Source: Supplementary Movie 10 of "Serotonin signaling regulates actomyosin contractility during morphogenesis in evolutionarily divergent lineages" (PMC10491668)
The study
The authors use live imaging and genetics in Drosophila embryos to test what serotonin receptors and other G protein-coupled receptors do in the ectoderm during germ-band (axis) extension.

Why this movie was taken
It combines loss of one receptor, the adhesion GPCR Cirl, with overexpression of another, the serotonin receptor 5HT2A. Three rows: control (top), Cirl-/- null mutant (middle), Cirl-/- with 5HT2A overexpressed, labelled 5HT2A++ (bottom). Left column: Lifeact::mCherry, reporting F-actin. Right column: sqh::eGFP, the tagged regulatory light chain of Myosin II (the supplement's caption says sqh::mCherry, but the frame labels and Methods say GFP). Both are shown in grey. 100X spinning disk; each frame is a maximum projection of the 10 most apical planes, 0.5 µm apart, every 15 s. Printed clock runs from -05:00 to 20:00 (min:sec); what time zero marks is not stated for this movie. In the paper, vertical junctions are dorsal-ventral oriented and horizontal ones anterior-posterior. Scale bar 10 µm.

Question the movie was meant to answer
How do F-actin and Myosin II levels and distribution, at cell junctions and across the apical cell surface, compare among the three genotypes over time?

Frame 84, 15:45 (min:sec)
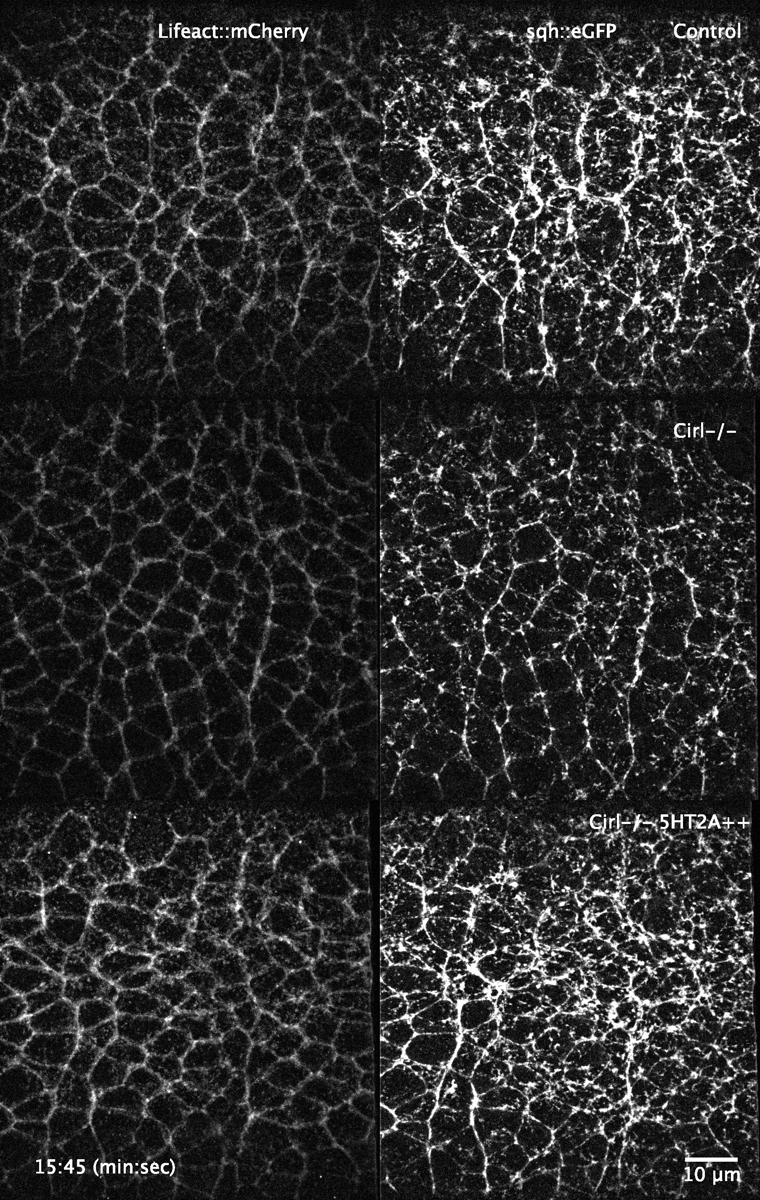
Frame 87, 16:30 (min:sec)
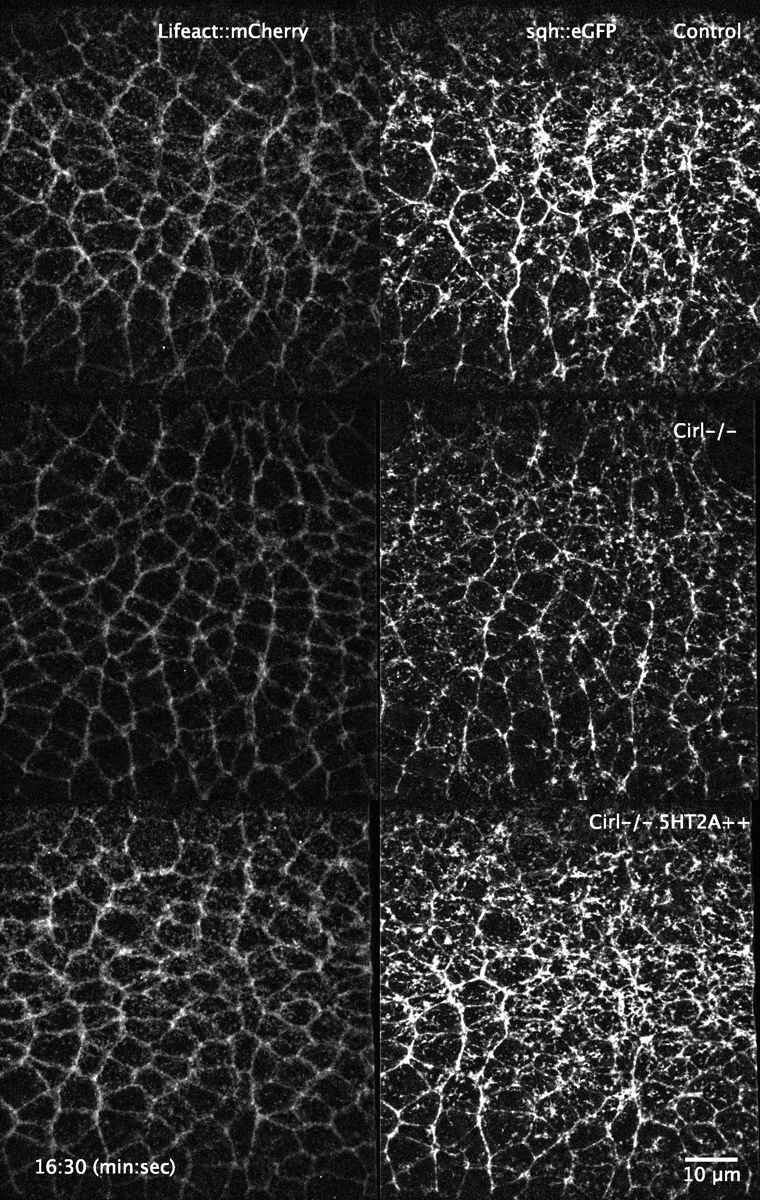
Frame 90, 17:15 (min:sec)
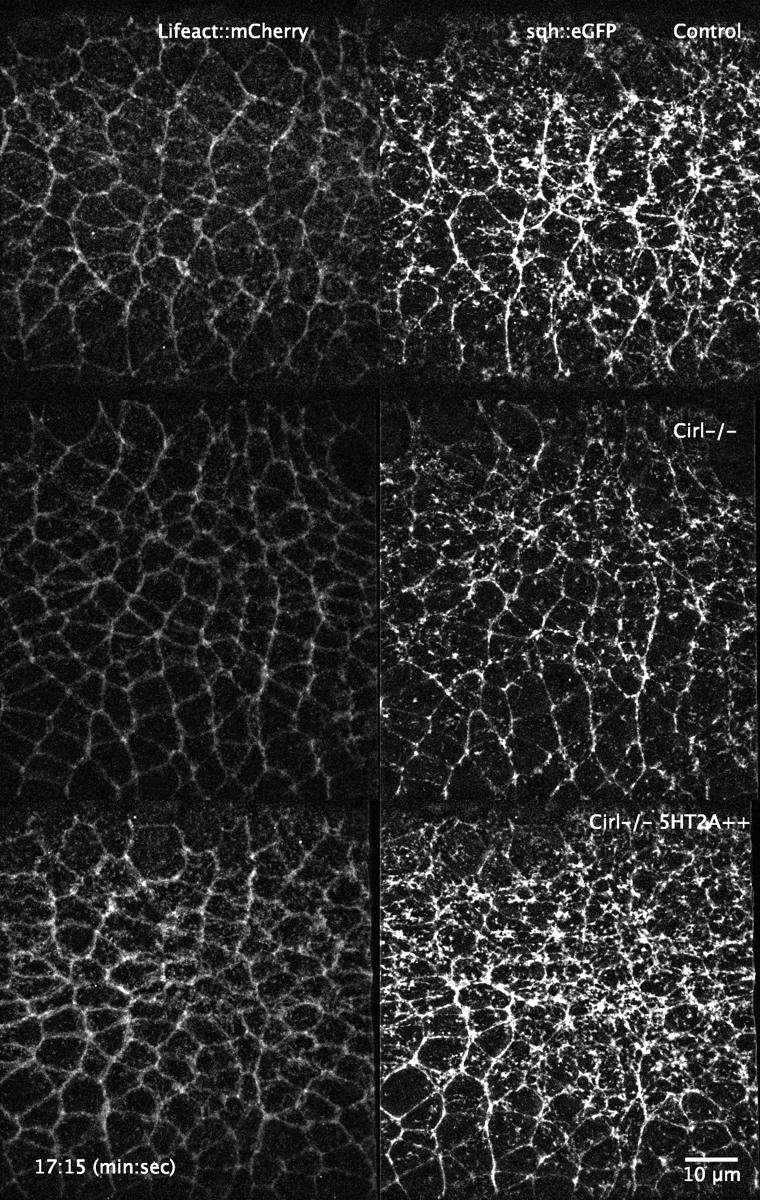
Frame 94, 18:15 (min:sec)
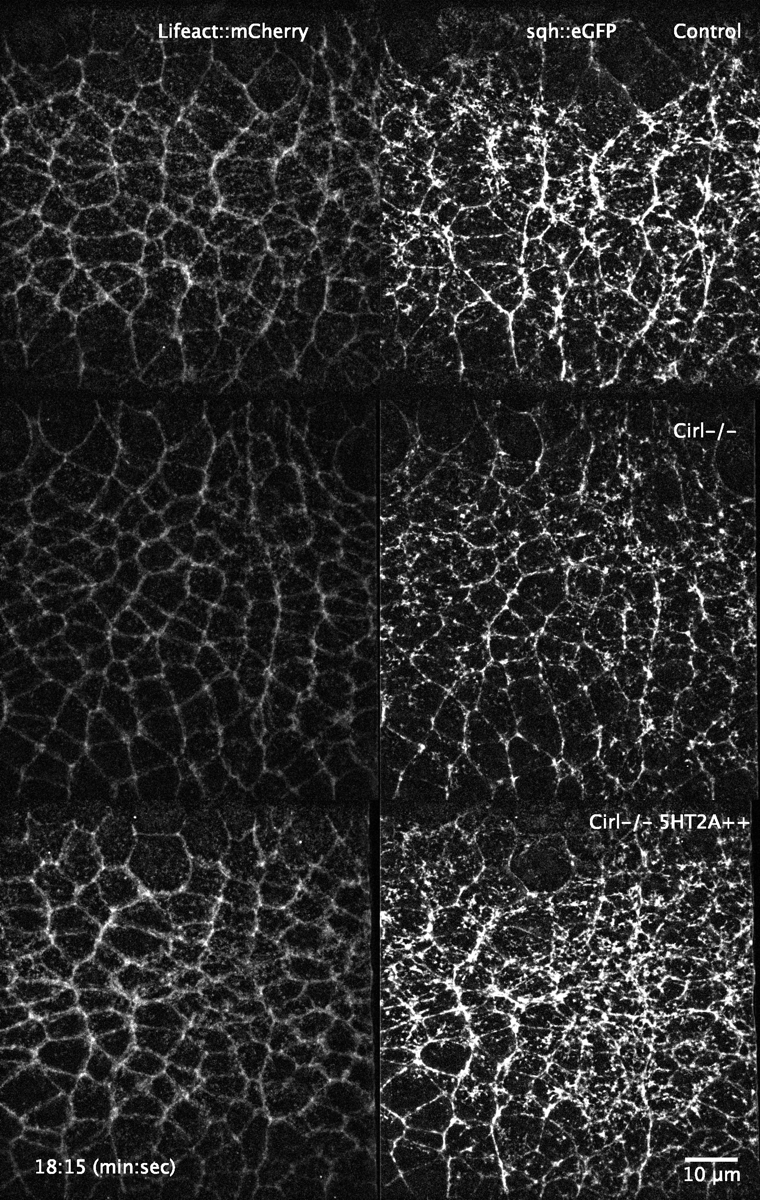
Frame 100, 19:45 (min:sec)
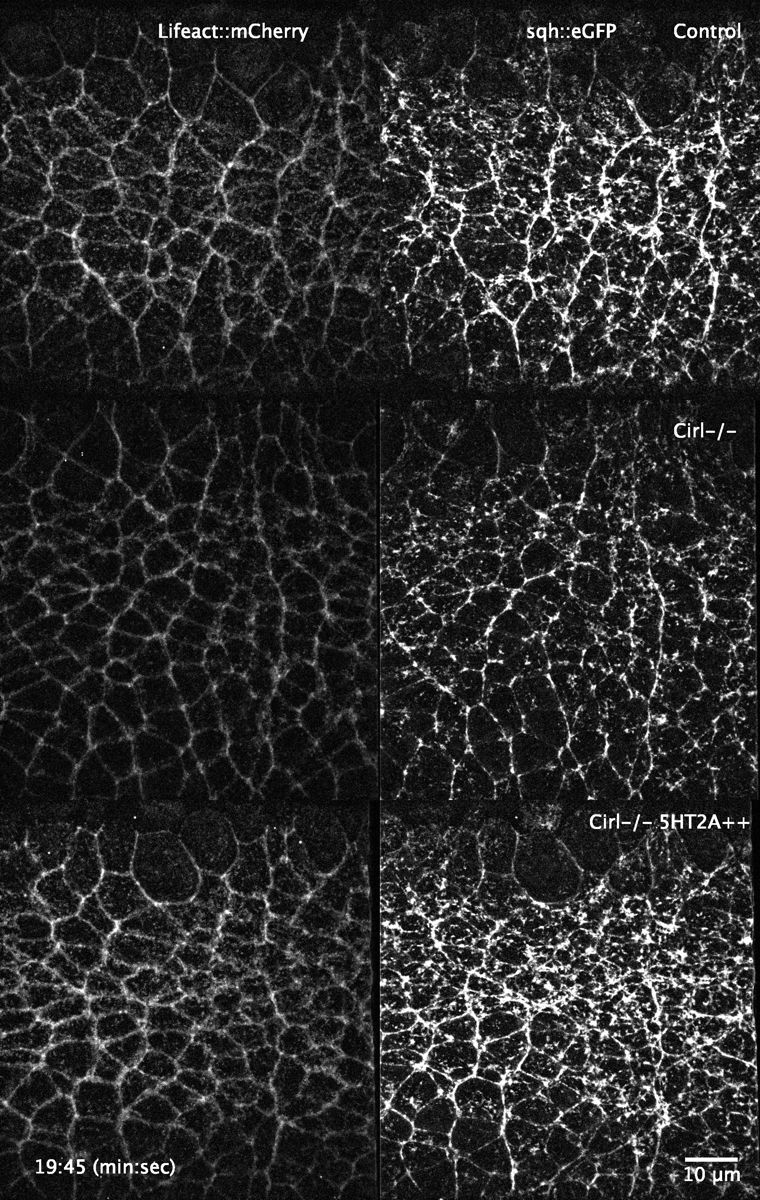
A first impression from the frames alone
Patch of cells with clear apices but thick junctional Myosin II, next to cells full of medial motor. Several large apices beside the paired cables have few medial clusters while their outlines stay heavily loaded, most strikingly around 17:00-19:15. A few cell diameters away, apices are packed with medial motor. Some clear apices refill within a minute, but the patch as a whole stays different. With the same overexpression, the two pools therefore separate regionally. In other work they are controlled by different RhoGEFs, so a local difference in Gα12/13-RhoGEF2 against Gβγ-Dp114RhoGEF input could explain it. Unequal transgene level, positional identity or mitotic entry are alternatives. The marginal bare cells differ because their outlines are thin.

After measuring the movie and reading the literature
Clear-topped cells are real but not genotype-specific
In one fly embryo lacking Cirl and overproducing a serotonin receptor, a patch of eight tracked cells has less motor protein across its tops relative to its edges than other cells do, but the same left-to-right trend appears in 7 of 8 embryos measured, including all three controls, so it looks like ordinary tissue variation of unknown cause.

The extending fly ectoderm keeps Myosin II in two places: along cell outlines, and in pulsing clusters across the apex. The first reader saw, in one Cirl-/- 5HT2A++ embryo, a patch with heavy outlines and clear apices beside cells full of clusters, and suggested locally different RhoGEF input. That cause cannot be tested here: the movie carries no GEF or Rho1 reporter, and there is one embryo per row.

The patch itself is visible. In eight tracked patch cells the medial/junctional ratio averages 0.33-0.40 over five successive 2-minute blocks, against 0.54-0.59 in fifteen reference cells; six of eight stay below the reference median throughout, and the other two in four blocks of five. Seven of eight have low medial signal, six of eight high junctional signal, five of eight both. I picked these cells by eye, but 84 automatically tracked cells also show spatial clustering of the ratio. The blackest apex is only a pulse trough: it rises from 19 to 73 grey levels within 45 seconds.

Several results limit the claim. Across the 84 cells the two pools rise together (rho 0.61), and only seven are low-medial and high-junctional, fewer than chance pairing would give; what is unusual is that six of seven sit at the left. The lowest-ratio neighbourhood has junctions slightly below average.

The pattern is also not special to this genotype. The ratio rises left to right in seven of eight embryos, including all three controls and Cirl-/-; a Trh-/- 5HT2A++ embryo lacks it. In the Cirl-/- companion, ten of thirteen such cells are in the left half. Movie 3 control and 5HT2A++ have left-hand clusters; movie 6 is weaker. Movie 9 control looks alike by eye. Against my reading, the present patch is stronger than in its two companions, the vertical position varies between embryos, and in movie 3 the trend comes mainly from junctions, elsewhere mainly from the medial pool. Curvature or depth was not excluded.

So I read this as ordinary regional variation with pulses on top, about 65% likely, its cause unknown. A transgene effect on its depth stays possible. Control of the medial pool through G12/13 and RhoGEF2 is known and compatible, but untested here.

The source paper plots embryo means of both pools, with junctional levels restored and medial levels partly restored. I found no within-field map in the text, Fig. 1, Fig. 3 or the review file; supplementary figures were not offered. Mapping the ratio in the authors' eight embryos per genotype, with known orientation, would settle it.

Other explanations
1. Local G12/13-RhoGEF2 vs Gbetagamma-Dp114RhoGEF difference: untested, no GEF or Rho1 reporter in this movie. As an effect peculiar to overexpression it is disfavoured, since all 3 controls share the trend; about 15%, because this patch is stronger than in its companions. 2. Pure pulse phase: rejected for the patch (8 of 8 cells below the reference median in at least 4 of 5 blocks over 10 min); accepted for cell 2's darkest moment. 3. Mitotic entry: 0 of 8 patch cells seen to divide, by eye; the movie ends too early to exclude later division; about 5%. 4. Large apex dilutes medial signal: medial vs area rho -0.04 (24 cells), ratio vs area 0.01 (84 cells), so not the cause here. Against: the ratio does fall with area in the companions (rho -0.29 control, -0.32 Cirl-/-), and within cells area and medial level are often anticorrelated (to -0.58). 5. Focus or curvature: Lifeact is dimmer lower left while patch junctions are bright in 6 of 8 cells, so focus alone fails, but a partial role remains; about 10%. 6. Unequal transgene level: cannot be tested; about 5%. 7. Parasegment-boundary neighbourhood: not tested, no segment marker.

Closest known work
Nearest: PMC10491668 (opened, passages and figures): same movie, medial and junctional pools measured separately as embryo means; left over is only the within-field pattern. PMC6258672 (opened, passages): the pools are distinctly regulated, medial Rho1 through G12/13 and RhoGEF2; no regional map in what I read. PMC4636290 (opened, passages): AP gradient of cell elongation culminating posteriorly; shape, not medial Myosin II. PMC4915814 (opened, passages): interface Myosin II at parasegment and intermediate boundaries; minimises medial signal. PMC9672098 (abstract only): global myosin gradient from patterned mechanical feedback; whether it splits the pools was not checked.

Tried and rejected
Early Lifeact segmentations oversegmented dim regions; replaced by seeded flow-propagated outlines and filtered automatic tracks. Patch cell 9 is poorly tracked and left out of tests. A map without segmentation agrees: ratio 0.26-0.30 lower left vs 0.39-0.51 right; 0.25-0.29 in part of Cirl-/-. A count of low-medial/high-junctional cells showed no excess over independence here (7 of 84), so the claim is about position only. The idea that a gradient of the medial pool explains all embryos failed for movie 3. Rho1 sensor movie 12 viewed, not measured. Three searches did not return the two-RhoGEF paper.

